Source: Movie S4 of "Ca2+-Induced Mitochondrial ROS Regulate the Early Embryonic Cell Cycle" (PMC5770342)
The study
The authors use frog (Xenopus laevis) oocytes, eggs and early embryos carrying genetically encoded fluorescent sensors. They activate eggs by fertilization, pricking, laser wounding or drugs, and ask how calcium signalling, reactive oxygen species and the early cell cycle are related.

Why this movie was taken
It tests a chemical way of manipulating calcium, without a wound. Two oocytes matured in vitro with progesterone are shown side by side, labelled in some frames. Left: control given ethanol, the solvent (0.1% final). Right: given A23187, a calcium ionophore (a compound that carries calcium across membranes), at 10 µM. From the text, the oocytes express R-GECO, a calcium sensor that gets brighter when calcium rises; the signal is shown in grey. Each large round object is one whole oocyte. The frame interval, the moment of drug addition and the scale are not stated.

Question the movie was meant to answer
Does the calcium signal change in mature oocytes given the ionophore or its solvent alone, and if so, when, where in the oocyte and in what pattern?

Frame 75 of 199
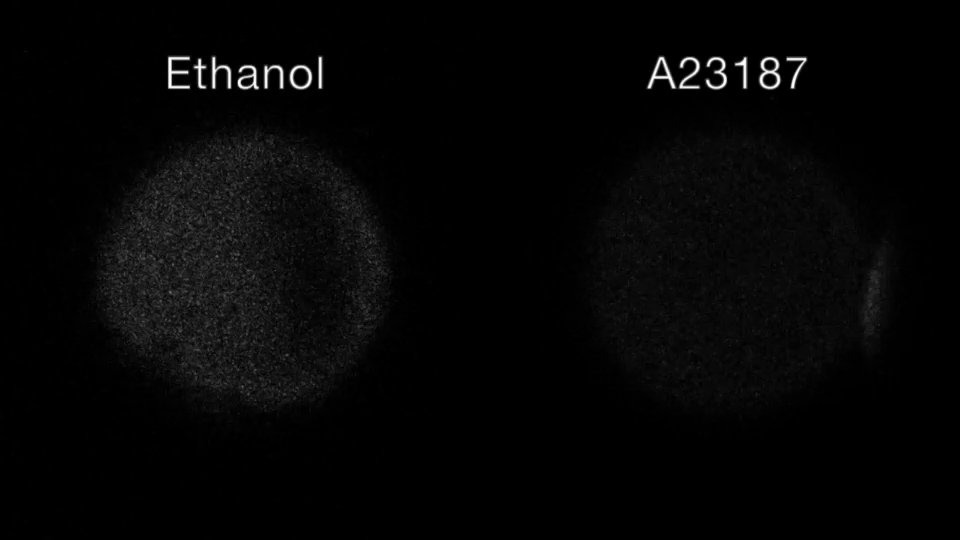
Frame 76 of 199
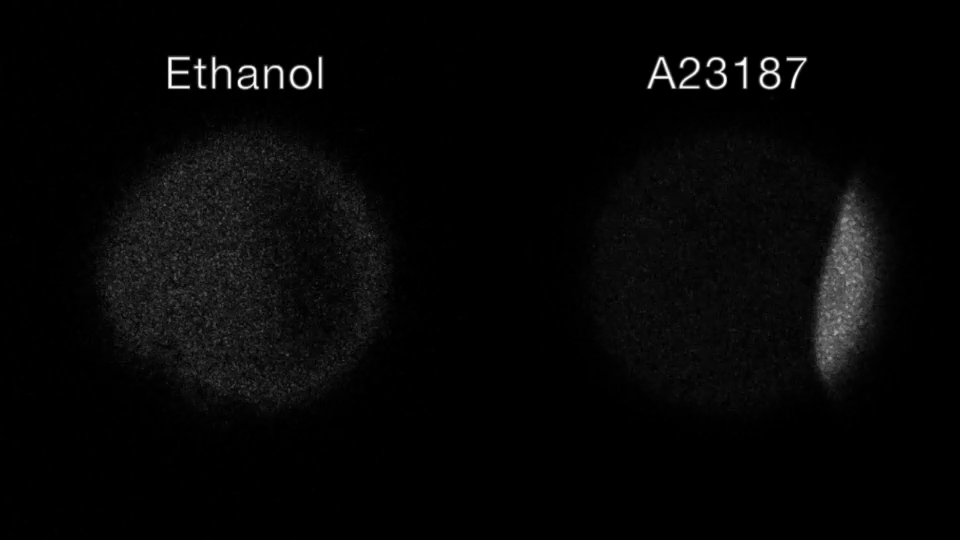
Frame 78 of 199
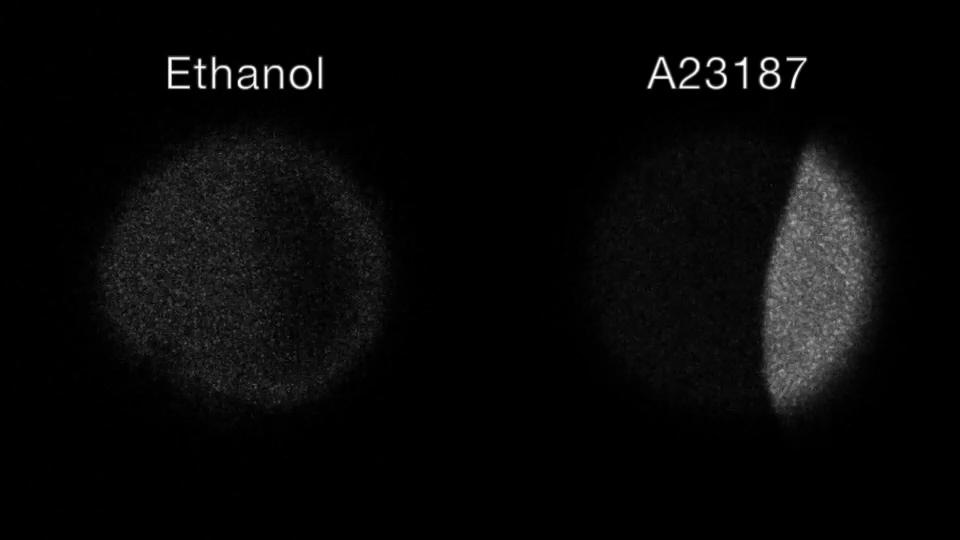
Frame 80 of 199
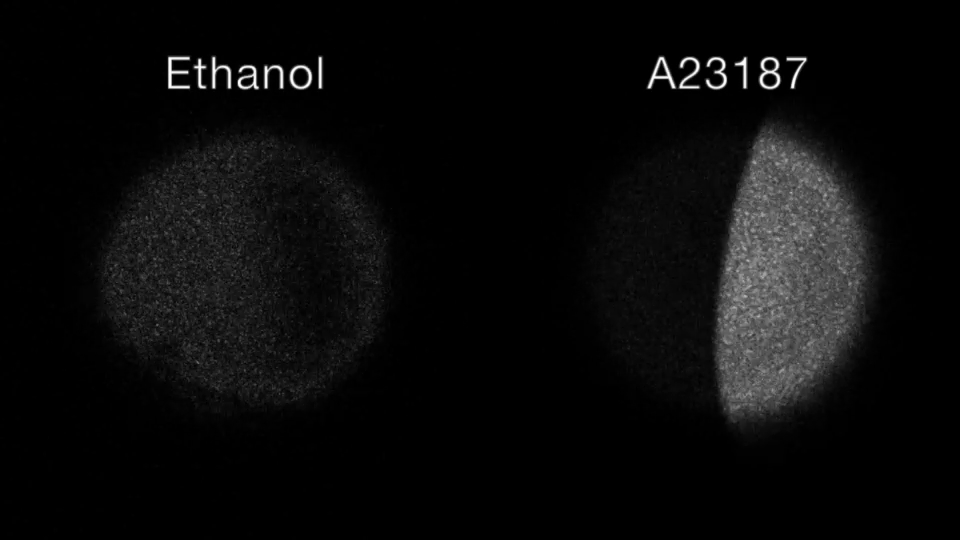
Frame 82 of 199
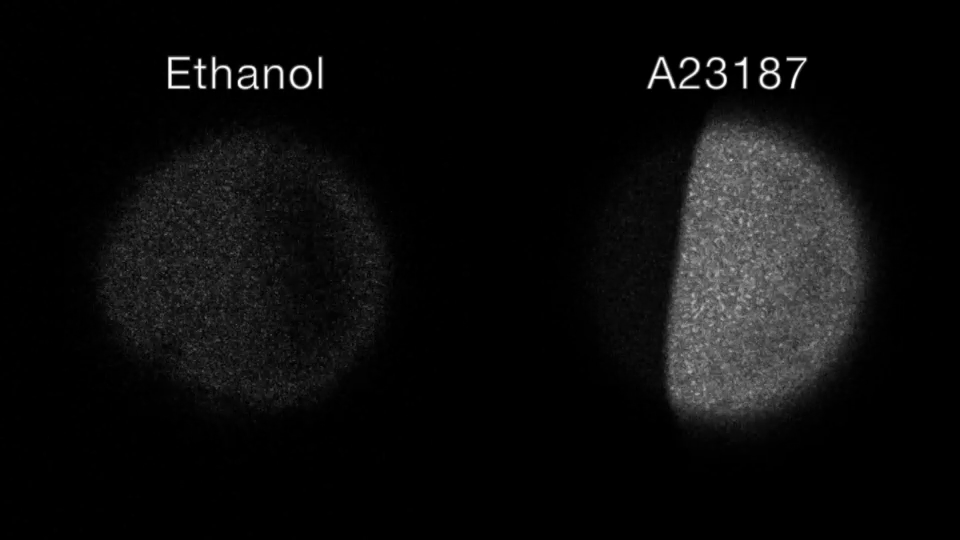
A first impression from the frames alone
A drug presumably present all around the cell evokes one calcium front from one margin, not a rise around the whole rim. Frames: R-GECO rises first as a thin sliver at one margin. A sharp-edged bright zone then crosses the cell, and no rim brightening, second origin or graded rise appears ahead of it. Knowledge: an ionophore acting only as a carrier should raise calcium wherever drug meets membrane, whereas calcium-induced release from ER produces a sharp relayed front. Inference: A23187 seems to act as a trigger that brings one patch of cortex to threshold, after which the oocyte's own release machinery carries the signal. The unexplained part is why a single patch fires first, and why the rest of the surface shows no detectable rise in the meantime. A drug gradient, an excitable patch of cortex or a mechanical touch could each explain it.

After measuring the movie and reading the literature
One drugged oocyte: one wave, hidden start
In the single frog oocyte filmed with a calcium-carrying drug, calcium rose as one sharp wave entering from one edge, after a faint glow had already been building at that edge, so the first visible sliver need not be the true start, and the far side of the cell was never seen.

What cannot be tested comes first. This is one treated oocyte and one ethanol control, with no record of drug delivery, time scale or animal pole. No movie combines the ionophore with blocked IP3 signalling or removed external calcium. The cause of the one-sided start, and the release mechanism, are therefore untested.

A mature frog oocyte is primed to answer a strong local calcium rise with a self-propagating wave. The first reader noted that a drug presumably around the whole cell produced one front from one margin. In 1 of 1 treated oocytes that front is real. After a sliver at frames 74-75 it crosses the disc in six to seven acquisitions. Its edge is 10-13 pixels wide, and points in its path jump about tenfold from a flat baseline. None of eight face sectors rose beforehand (-3.2 to +1.3%). The ethanol oocyte did not fire.

One part of the observation is wrong. Outside the right limb, where the sliver will appear, a dim glow climbs from about 0.25 to 0.74 grey levels over frames 62-73, while the cell outline stays put to about a pixel. The glow is weak: neighbouring sectors rise a little, the outermost ring creeps up from the start of the record, and the control's halo wanders by about 0.2 without net rise. I read it, as inference, as out-of-focus light from calcium already high at or behind the limb. The geometry only partly agrees: a sphere fit favours an origin slightly on the visible side of the limb at frame 71-72, later than the glow, and a remote planar centre fits marginally better. So the first sliver is not a demonstrated origin, and the hidden side is unknown.

Regenerative spread is the best explanation. Laser wounds give spreading waves in 11 of 11 calcium-competent mature oocytes by eye, sharp in the two measured, and in 0 of 2 with EGTA or IP3 phosphatase. That block was not tested for A23187, so the shared mechanism is inferred from likeness and from known Xenopus biology. Where the drug arrived first is the likeliest reason for the side.

The source paper already reports the A23187 wave; Figure 2 shows only the ROS consequence. Starfish oocytes in ionomycin light the whole cortex, while Drosophila eggs in a bath stimulus start a wave at one pole. What is new is small: a quiet visible face and a build-up at one limb, in one oocyte.

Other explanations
A. Uneven drug delivery sets the side (about 45%; compatible with a relay). For: one-sided start. Against: a drug front alone would not be expected to give a 10-13 px edge. Untested: no dye or delivery record.
B. Local cortical excitability, such as an injection site or the animal cortex (about 30%). For: bright secondary spots in several laser oocytes. Against: there the spots light up as the wave arrives and do not visibly start one; none is visible here. Untested: pole not marked.
C. Touch or prick during addition (about 15%). For: pricking activates mature oocytes. Against: no visible wound, outline stable to about 1 px.
D. Spontaneous activation unrelated to the drug (about 5%): one treated and one control oocyte cannot exclude it.
E. Carrier influx over the whole membrane without relay (<5%): against, flat face and sharp front. A uniform rise below about 5%, or on the hidden side, is not excluded.
F. Splice, drift or display artefact: <3% for the wave; about 10% for the weak glow, which sits near a black level clipped to 0 where the control also varies by about 0.2.

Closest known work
Nearest: PMC5770342 (source, opened): the same oocyte and movie, reported as 'a wave' after A23187. Left as new: only the measured front, the quiet visible face and the precursor glow in that one oocyte.
PMC4400597 (opened): Drosophila eggs in activation buffer give one wave, 69% from the posterior and 18% from the anterior; a bath stimulus giving a localized origin is known. Differs: species, osmotic trigger.
PMC3377674 (opened): ionomycin on immature starfish oocytes lights the entire cortex in 8 of 9 before spreading inward, the whole-rim pattern. Differs: species, stage, drug.
PMC4227238 (opened): review, self-propagating Xenopus fertilization wave. Same kind of wave, other trigger.
PMC3031513 (opened): A23187 activates in vitro matured Xenopus oocytes; no calcium imaging in the passages read.
PMC12071386 (opened): ionophores give a single broad calcium signal in eggs.
PMC2113661: could not be opened. Older amphibian and medaka ionophore work is not in the results I could open, so prior report of this pattern is not excluded.

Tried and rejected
Drift or focus shift as cause of the right glow: disfavoured, bulk edge stable to about 1 px. Label fade-in: unlikely, the peak is at the limb, not the label, and continues after the label is full; the upper sectors are label-contaminated. Planar wave centred on the visible margin: rejected, rms 10 px. Origin far behind the cell (120-135 degrees): poor fit, rms 11-22 px, assuming a sphere and constant speed. Absolute speed: not computed, interval and scale unknown. In two laser movies the front's radial spread grew from about 1 to 7-17 px in the last frames measured; I infer cropping at the panel edge but did not test it.

